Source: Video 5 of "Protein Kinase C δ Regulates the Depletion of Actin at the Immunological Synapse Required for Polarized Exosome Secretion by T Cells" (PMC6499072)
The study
The authors use human T-cell lines, mainly Jurkat clones, meeting antigen-presenting Raji B cells to study the role of protein kinase C delta, a kinase activated by the lipid diacylglycerol (DAG), in the traffic of multivesicular bodies (MVB) and exosome secretion at the immune synapse.

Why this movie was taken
To follow DAG and MVB together in living cells during synapse formation. J-HM1-2.2 Jurkat cells (expressing a human muscarinic receptor) co-express CFP-CD63 (cyan, MVB marker) and U.DAG2 (green, a sensor built from PKC delta without its C2 domain; it moves to membranes and brightens on binding DAG). They are challenged with Raji cells labelled with CMAC (blue) and pulsed with the superantigen SEE. Top left: cyan plus blue; top right: green plus blue; bottom left: transmitted light plus blue; bottom right: text label. Yellow arrows were added by the authors. Widefield time-lapse, fluorescence deconvolved. Printed clock 0 to 128 min; 43 frames, so about 3 min apart if evenly spaced. No scale bar is visible in the frames supplied.

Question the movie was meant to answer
Where is the DAG sensor signal in the T cell over time, does its brightness change, and how does it relate to the CD63 vesicles and the contacts with Raji cells?

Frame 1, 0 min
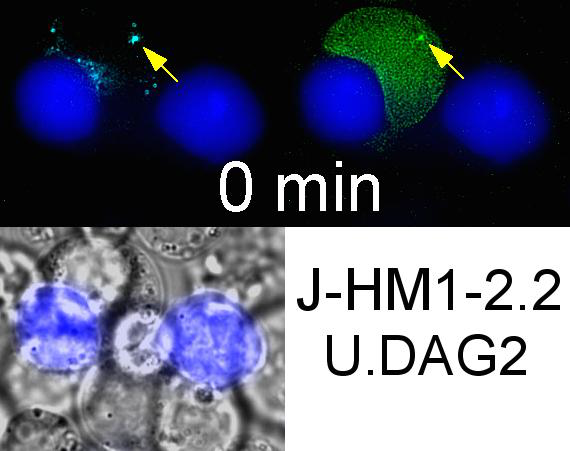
A Jurkat T cell is meeting SEE-pulsed Raji cells, and it already has one of them in a broad embrace: its body is moulded around the Raji cell on one flank, while the Raji cell on the other side is at most barely touched. SEE bridges MHC class II on the Raji cell to the T-cell receptor. From other work, receptor triggering activates phospholipase C gamma, which makes DAG at the synapse membrane. DAG recruits novel PKCs, the centrosome moves toward the contact, and MVBs follow, some eventually fusing with the membrane to release exosomes. This movie asks where DAG appears relative to those MVBs.

For now the U.DAG2 sensor is mostly spread through the cell, with no bright rim at the contact, so strong DAG accumulation there is not detectable. Time zero need not be first contact, so an early DAG pulse could have been missed. CD63 vesicles are divided between a loose cluster already beside the embraced Raji cell and a compact group away from that contact. Only the latter, marked by the arrows, coincides with a small sensor spot. That suggests DAG on or near these MVBs; CFP spillover is possible, though the contact-side cluster shows no matching spot.

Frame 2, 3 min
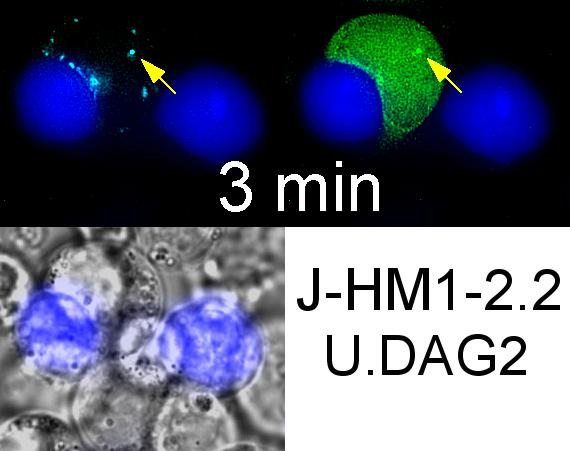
The T cell appears to be organising its MVBs along the synapse, and DAG-sensor spots now mark vesicles in two places. CD63 vesicles beside the embraced Raji cell, a hazy cluster before, form a row of discrete spots along the interface, with the brightest group near the middle of the contact. Dynein-driven transport toward a centrosome already close to the synapse could do this, although refocusing may also have sharpened the vesicles.

U.DAG2 is brighter through most of the cell, but without an obvious band along the contact. Because the probe brightens on binding, this fits DAG rising on many membranes; a whole-cell increase could equally come from a focal shift or a dim first frame, so one interval is not proof. The arrowed MVB keeps its matching sensor spot as it moves, and the bright CD63 group at the contact, unmatched at 0 min, now carries a sensor spot of similar strength. DAG on or near both MVB groups would explain this; CFP spillover would also mark the brightest vesicles, so it stays possible. The arrowed group has shifted roughly along the contact axis rather than clearly toward it, and the second Raji cell still has no broad synapse.

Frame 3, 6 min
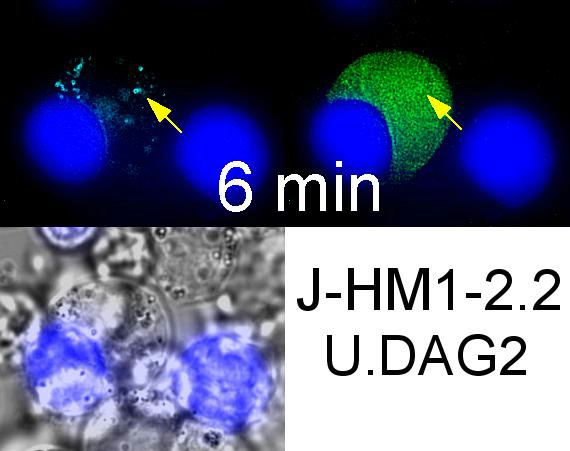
The T cell holds its synapse with the embraced Raji cell, but its MVBs have not settled into a stable row there. The vesicles previously strung along the interface have given way to discrete CD63 structures near one edge of the contact, with only haze at its middle. MVBs may be moving along microtubules in both directions before polarity is fixed, but several now look ring-like and the focus appears to have changed, so some may simply have left the sharp plane.

U.DAG2 stays about as bright as at 3 min, making that rise more than a one-frame flicker, yet it remains diffuse, without a contact band. The arrowed MVB has barely moved relative to the embraced Raji cell, but its sensor spot has almost vanished. My earlier case for a lasting DAG–MVB association is therefore weaker: DAG there may be transient, or defocus may hide it. The second Raji cell still has no broad contact; the whole group has drifted together.

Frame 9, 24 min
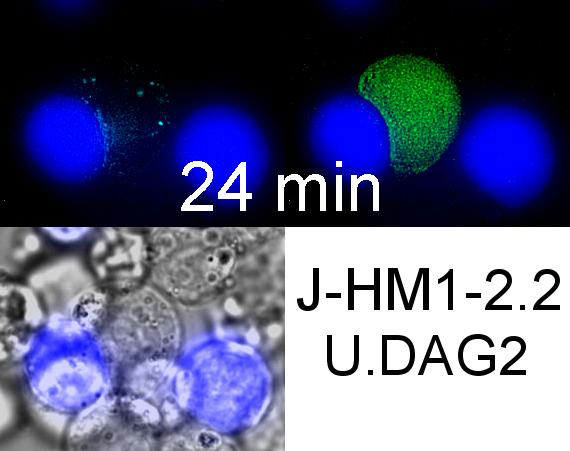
The T cell is drawing back part of its spread over the embraced Raji cell while its CD63 signal comes to lie along the remaining synapse. The granule-filled lobe that capped the Raji cell shrinks unevenly to a small knob, and the boundary held against the Raji cell shortens by roughly a third, leaving the T cell compact and crescent-shaped, probably through actomyosin contraction.

U.DAG2 is not rising: it is at or slightly below its 6 min level, with one-frame, cell-wide dips at 15 and 21 min. The first dip falls to about the 0 min level while Raji dye stays steady, so the early rise may have been recovery from a similar dip. Such fast, whole-cell swings look more like focus or illumination than DAG turnover. By 24 min a thin, weak sensor line does edge the contact, about 15% above the cytoplasm just behind it and absent from the free edge. It could be a little DAG at the synapse or simply membrane seen edge-on.

The arrowed CD63 group regains a sensor spot at 9 min. A bright CD63 structure, possibly the same group, lies closer to the synapse at 12 min with a matching spot; both stay there, fading, until about 18 min and are gone by 21 min. This revives the DAG–MVB association I had weakened, though CFP spillover remains possible. Fine CD63 signal and haze then gather at the contact: MVBs may be docking, or fewer may be in focus elsewhere, as several remain at the far side. The second Raji cell still has no broad synapse.

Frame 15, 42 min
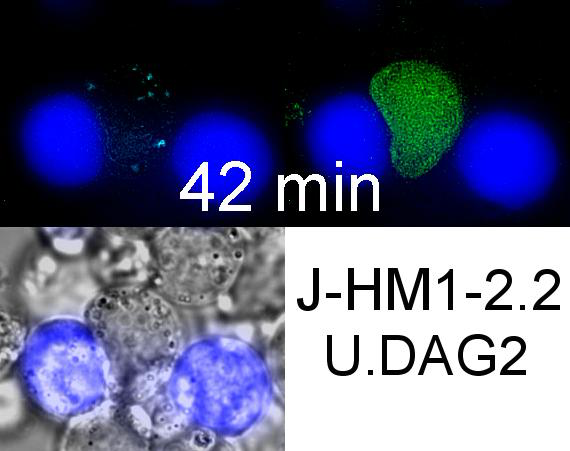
The T cell loosens its embrace slightly while keeping a CD63 pool behind the first synapse for most of this interval. The granule-filled knob persists until about 39 min, then merges into the cell body by 42 min, and the concavity flattens a little while the contact keeps nearly the same length. Cortical actomyosin tension is probably rounding the cell up.

The fine CD63 line at the contact sharpens at 27 min and breaks up by 30–33 min, so it is not lasting docking at the membrane. A softer CD63 haze nevertheless stays at or just behind the contact through most of 33–39 min. That suggests out-of-focus MVBs, perhaps around a centrosome still facing this synapse, rather than wholesale fusion or dispersal. By 42 min the clearest MVBs lie along the outer margin and on the side facing the second Raji cell, where no broad synapse is evident.

U.DAG2 stays diffuse at about its earlier level, apart from a one-frame, cell-wide dip at 30 min that says little about DAG. The thin, weak sensor line along the contact persists, a little over 10% above the cytoplasm behind it, with no counterpart on the free edge; strong DAG enrichment is not visible. The bright MVBs at 42 min have at most a faint sensor excess, so any DAG association is weaker than in the early spots.

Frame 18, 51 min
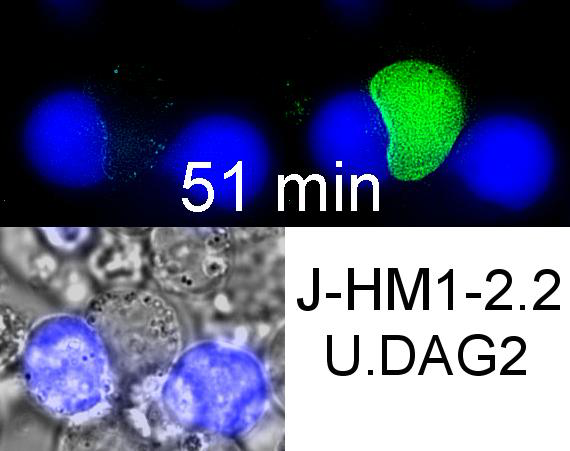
The T cell enters a strong phase of DAG-sensor brightening while keeping its concave synapse with the embraced Raji cell. U.DAG2 falls by about a third at 45 min, recovers by 48 min, then jumps by roughly 60% throughout the cell by 51 min. The outline enlarges slightly rather than shrinking, so packing of the same probe into a smaller profile does not explain the rise. Raji dye stays steady, which argues against a general exposure change, though a focal or sensor-channel change remains possible. The 45 min fall, undone within one frame, shows that this channel can swing without an obvious biological cause. Sustained receptor signalling raising DAG on many membranes is therefore only probable.

The thin sensor line along the contact persists, about 10% above the cytoplasm behind it and missing from the free edge. It grows with the whole cell rather than ahead of it, so the rise is not a synapse-led DAG pulse at this time resolution.

The large MVB clusters near the outer margin and second Raji cell persist at 45 min, then dwindle to small puncta, while fine CD63 puncta line the synapse again by 51 min. Redistribution or fusion could do this, as could defocus. CD63 is dimmer at 51 min than at 45 min although U.DAG2 has risen, so CFP spillover cannot drive the whole-cell increase.

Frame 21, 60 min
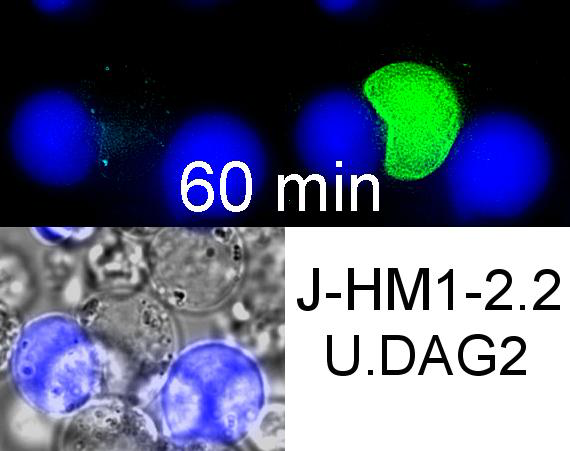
The T cell sustains its high DAG-sensor state with its CD63 pool gathered behind the first synapse, while that contact slides and partly loosens. U.DAG2 stays bright from 51 to 60 min in a nearly unchanged outline, so this is not a one-frame flicker, although a lasting focus or sensor-channel change remains possible. The embraced Raji cell overlaps the T cell more at 54–57 min, then pulls back by 60 min, leaving a notched edge and a pale zone along part of the contact. Shifting cortical tension or a push from crowding neighbours could cause this. The opposite flank now lies flattened against the second Raji cell over part of its length, although nothing here shows whether receptors are engaged.

The contact looks brighter at 54–57 min mainly because sensor and Raji dye are superimposed. The sensor itself is no higher there than just behind, and by 60 min it is strongest through the cell interior; near-saturation may hide a weak rim.

CD63 puncta brighten at the synapse by 57 min. At 60 min a few mark its edges and the densest haze lies directly behind it, while outer-margin vesicles stay faint. This is polarisation of much of the visible MVB pool to the first synapse, probably around a nearby centrosome, although focus could contribute. The bright sensor hides any vesicle-specific DAG.

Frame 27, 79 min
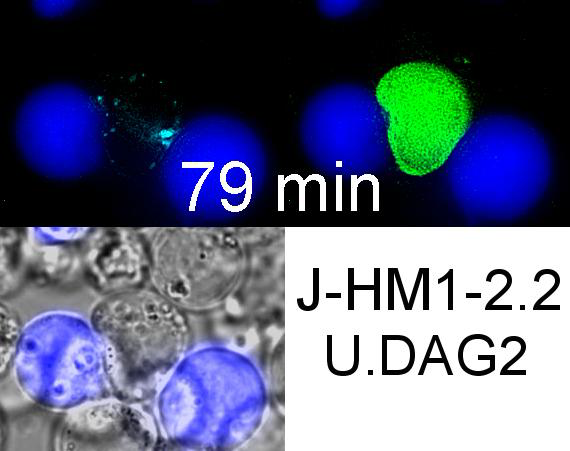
The T cell swings its MVB pool from the first synapse to the side facing the second Raji cell. At 64 min the densest CD63 haze still lies behind the first contact; by 67 min haze and bright puncta lie across the cell near the second Raji cell, about half a cell diameter away. They then build into one dominant cluster by 79 min. Haze and puncta moving together within 3 min suggests a centrosome and its attached vesicles turning, or the whole cell rotating, more than separate vesicles arriving one by one; the centrosome is unlabelled. In other T cells the centrosome can swing between two engaged targets (PMC2603019). The T cell's flank is flattened against the second Raji cell here, so a second contact exists, but whether it is a signalling synapse is not shown.

A second CD63 group brightens near the first synapse's edge at 76 min but is reduced to scattered puncta by 79 min, so the swing is not a clean transfer of every vesicle.

The granule-filled knob, prominent again at 64–70 min, is reabsorbed by 73 min, and the T cell rounds up with a shallower notch by 79 min.

U.DAG2 dips cell-wide at 70 min and recovers by 76 min, without a clear contact band. DAG could be fluctuating, but focus is at least as likely. Near-saturation still hides whether the new cluster carries DAG.

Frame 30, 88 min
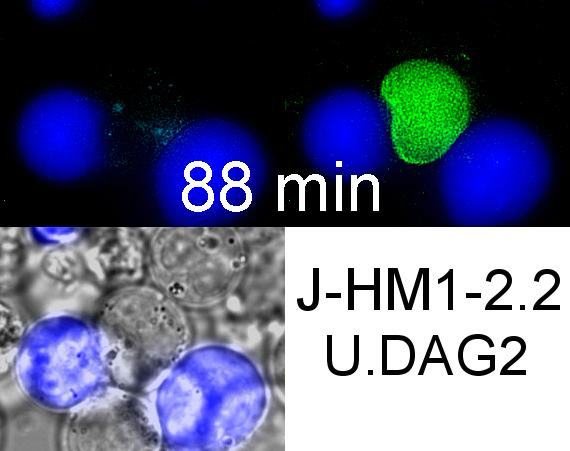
The T cell keeps its MVB pool at its flattened contact with the second Raji cell instead of returning it to the established synapse. The CD63 cluster blurs at 82 min, reappears as several bright puncta in nearly the same place at 85 min, and is haze again by 88 min. Such recovery argues against the first loss being wholesale fusion; vesicles moving through the focal plane are likelier, and the last fading may be the same. A microtubule-organising centre could be holding the pool there, though I am guessing. The flank pressed against that Raji cell is now nearly as long as the contact with the first, so this is a broad contact; without receptor or actin markers I cannot call it a synapse.

U.DAG2 stays high until 85 min, then dims cell-wide by about a fifth at 88 min while Raji dye holds. DAG may be falling, but one frame cannot exclude defocus. With less saturation, neither a strong contact band nor a distinct spot at the CD63 haze emerges. The T cell keeps its notch and shortens slightly at its lower end, while a pale, granule-containing region persists beside the first synapse.

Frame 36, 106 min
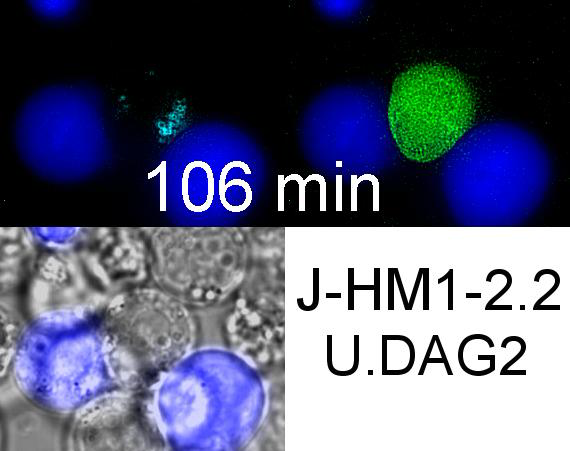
The T cell rounds away from its first synapse while its MVB pool spreads along its contact with the second Raji cell. The concave notch is clear until about 94 min, shallows from 97 min and is nearly gone by 106 min. The first pair still abut, so this looks like loosening rather than detachment, probably cortical tension overcoming weakening adhesion.

The flank against the second Raji cell stays straight and is now the longer close contact. At 97–103 min CD63 vesicles lie in a strip along it, which is how MVBs polarised to a synapse would look; receptor engagement there is not reported. By 106 min they have drawn slightly inward into a large group of discrete vesicles. Their persistence weakens wholesale fusion as the cause of the earlier fadings. A smaller group brightens beside the first synapse at 94 min but soon dwindles.

U.DAG2 recovers only partly by 94 min, to about 10% below its 85 min level, then slides a little further before a sharper drop at 106 min. The slow slide may be falling DAG, bleaching or a changing focal plane. At 106 min the first Raji cell's dye falls by about a fifth but the second's hardly changes, so the first partner is probably leaving focus. The MVB strip has no sensor counterpart at 97–103 min, and even at 106 min only the brightest vesicle shows a faint one. Strong DAG enrichment there is unlikely, and neither contact shows a strong band.

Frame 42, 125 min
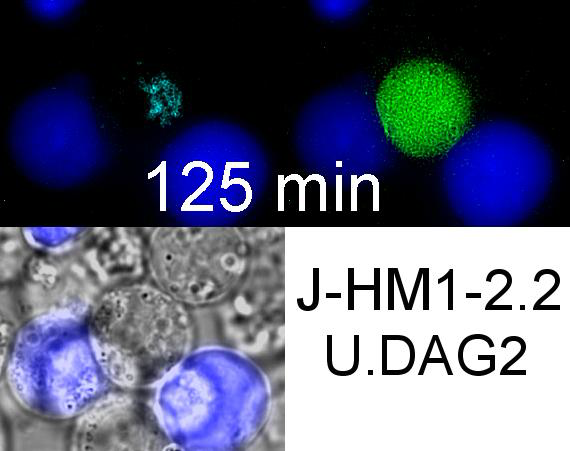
The T cell finishes rounding up and its MVB pool draws inward, away from the contact with the second Raji cell, as its DAG-sensor signal declines. By 125 min the T cell is nearly circular, with a smooth, convex face against the first Raji cell; they remain in contact, but the early embrace has gone. The flattened flank against the second Raji cell shrinks as well, so the T cell loosens from both partners. The pale, granule-containing region lies within the sensor-filled outline, so it is probably T-cell cytoplasm beside the first contact.

The CD63 vesicles stay together as they shift gradually, while the few beside the first synapse disappear by about 112 min. A microtubule-organising centre could carry the group, though cell rotation would look similar. Polarisation toward the second Raji cell was therefore temporary. The pool still sits on the side away from the first synapse.

U.DAG2 recovers only partly by 109 min, fades steadily to 118 min, drops further at 121 min, then partly recovers. Underneath the brief dips the trend is downward, to about three quarters of its 100–103 min level. Falling DAG as both contacts relax would fit; bleaching or the cell moving out of focus would too, since the first Raji cell's dye also dims at 121 min. No strong contact band appears. At 115–121 min the sensor is a few percent higher at the CD63 vesicles, too little to separate weak DAG from CFP spillover.

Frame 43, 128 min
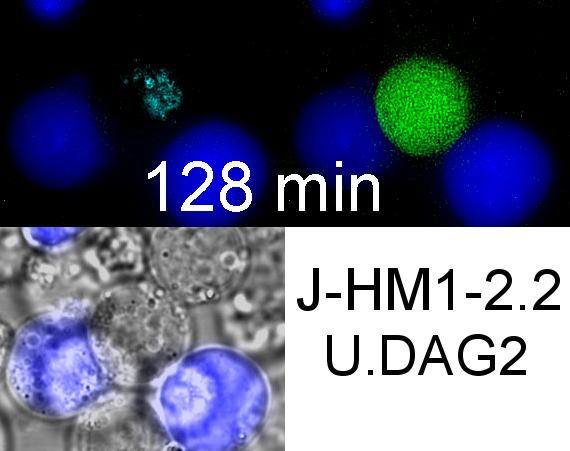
The T cell ends the movie round and still touching its first Raji partner, with its MVBs not committed to either contact. The CD63 pool stays together, shifting slightly farther from the second Raji cell. A bright punctum and a few scattered vesicles now extend across the T cell's upper part, without forming a row at the first synapse. Short-range microtubule transport could do this, as could slight cell rotation, and the softer granules in transmitted light suggest that focus also changed.

U.DAG2 remains diffuse and about as bright as at 125 min, with no strong contact band and no distinct spot on the CD63 pool.

Over the whole movie, then, the sensor brightened cell-wide at 51 min, held a plateau to about 85 min apart from a dip at 70 min, and declined as the embrace opened, ending modestly above its level before 51 min. DAG rising and falling on many membranes is one explanation; probe supply, bleaching and focus are others, and much of the diffuse signal may be unbound probe. Clear matching spots on MVBs appeared only early and transiently, and the contact had at most a thin, weak sensor line. The MVB pool visited the first synapse, then the second contact, and stayed at neither. Fusion and exosome release were never directly visible.

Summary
SEE on the Raji cell engages the T-cell receptor. From other work, phospholipase C then makes DAG at the synapse, novel PKCs respond, and the centrosome and MVBs move to the contact before exosomes are released (reviewed in PMC7177964). Here the Jurkat cell already embraces one Raji cell at 0 min, so the onset of signalling may be missed. CD63 vesicles sit both beside that synapse and away from it. They line the contact at 3 min and again at 24–27 min, and a CD63 haze stays close behind it for much of the time to 64 min, densest at 54–64 min. The T cell withdraws part of its spread by 24 min. U.DAG2 jumps cell-wide by about 60% at 51 min, plateaus to about 85 min, then declines. Between 64 and 67 min the MVB pool swings across the cell to the flank facing the second Raji cell, where the T cell has flattened, and at 97–103 min it lies in a strip along that contact. The T cell loses its concavity by 106 min and ends nearly round, still touching its first partner, with its MVBs drawn inward from the second and away from the first.

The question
The movie answers partly. U.DAG2 fills the T cell throughout. A thin line along the first contact, about 10–15% above the cytoplasm behind it at 24–51 min, is the only sign of synaptic enrichment. The same probe gives a far stronger surface rim in single cells in another movie of the study, so strong DAG accumulation at this contact is not shown. Brightness rises strongly at 51 min, falls by over a third from its plateau by 128 min, and ends modestly above its earlier level. The rise at 3 min is no larger than the recoveries from one-frame dips seen at 15, 30 and 45 min, so it is weak evidence. Focus or sensor-channel changes could contribute throughout. Matching sensor spots mark CD63 vesicles at 0–3 min, including a group at the contact at 3 min, and again at 9–18 min, so DAG may associate with MVBs briefly; CFP spillover remains possible. The late CD63 pool shows at most a few percent of sensor excess. MVBs polarise to the first synapse and then toward the second contact, but neither arrangement lasts; fusion and exosome release are not shown.

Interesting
First, the sensor brightens long after the embrace began and then fades as it opens (51–128 min). Late DAG signalling that ends as the synapse relaxes is possible, but probe synthesis, bleaching and focus could give the same curve. A T cell on an anti-TCR surface in another movie of the study also brightens diffusely and slowly, so a late, diffuse rise is not unique to this cell. I am sure of the timing, unsure of the cause. A DAG-binding-dead probe with a co-expressed reference protein, and phospholipase C inhibition after 51 min, would separate these.

Second, the MVB pool crosses about half a cell diameter within 3 min (64–67 min), lines the second contact, then leaves it. Other T cells swing their centrosome between two engaged targets (PMC2603019); this cell could be doing so, or simply rotating. I am fairly sure of the movement, unsure of the mechanism. Volumetric imaging with centrosome and nuclear markers, using second partners with or without SEE, would test this.

Third, a granule-filled knob beside the first Raji cell shrinks, is reabsorbed by 42 min, returns by 64 min and merges again by 73 min. It may reflect cycles of cortical contraction and spreading. I am fairly sure of the shape changes, unsure of the mechanism. LifeAct imaging with myosin II inhibition would test it.

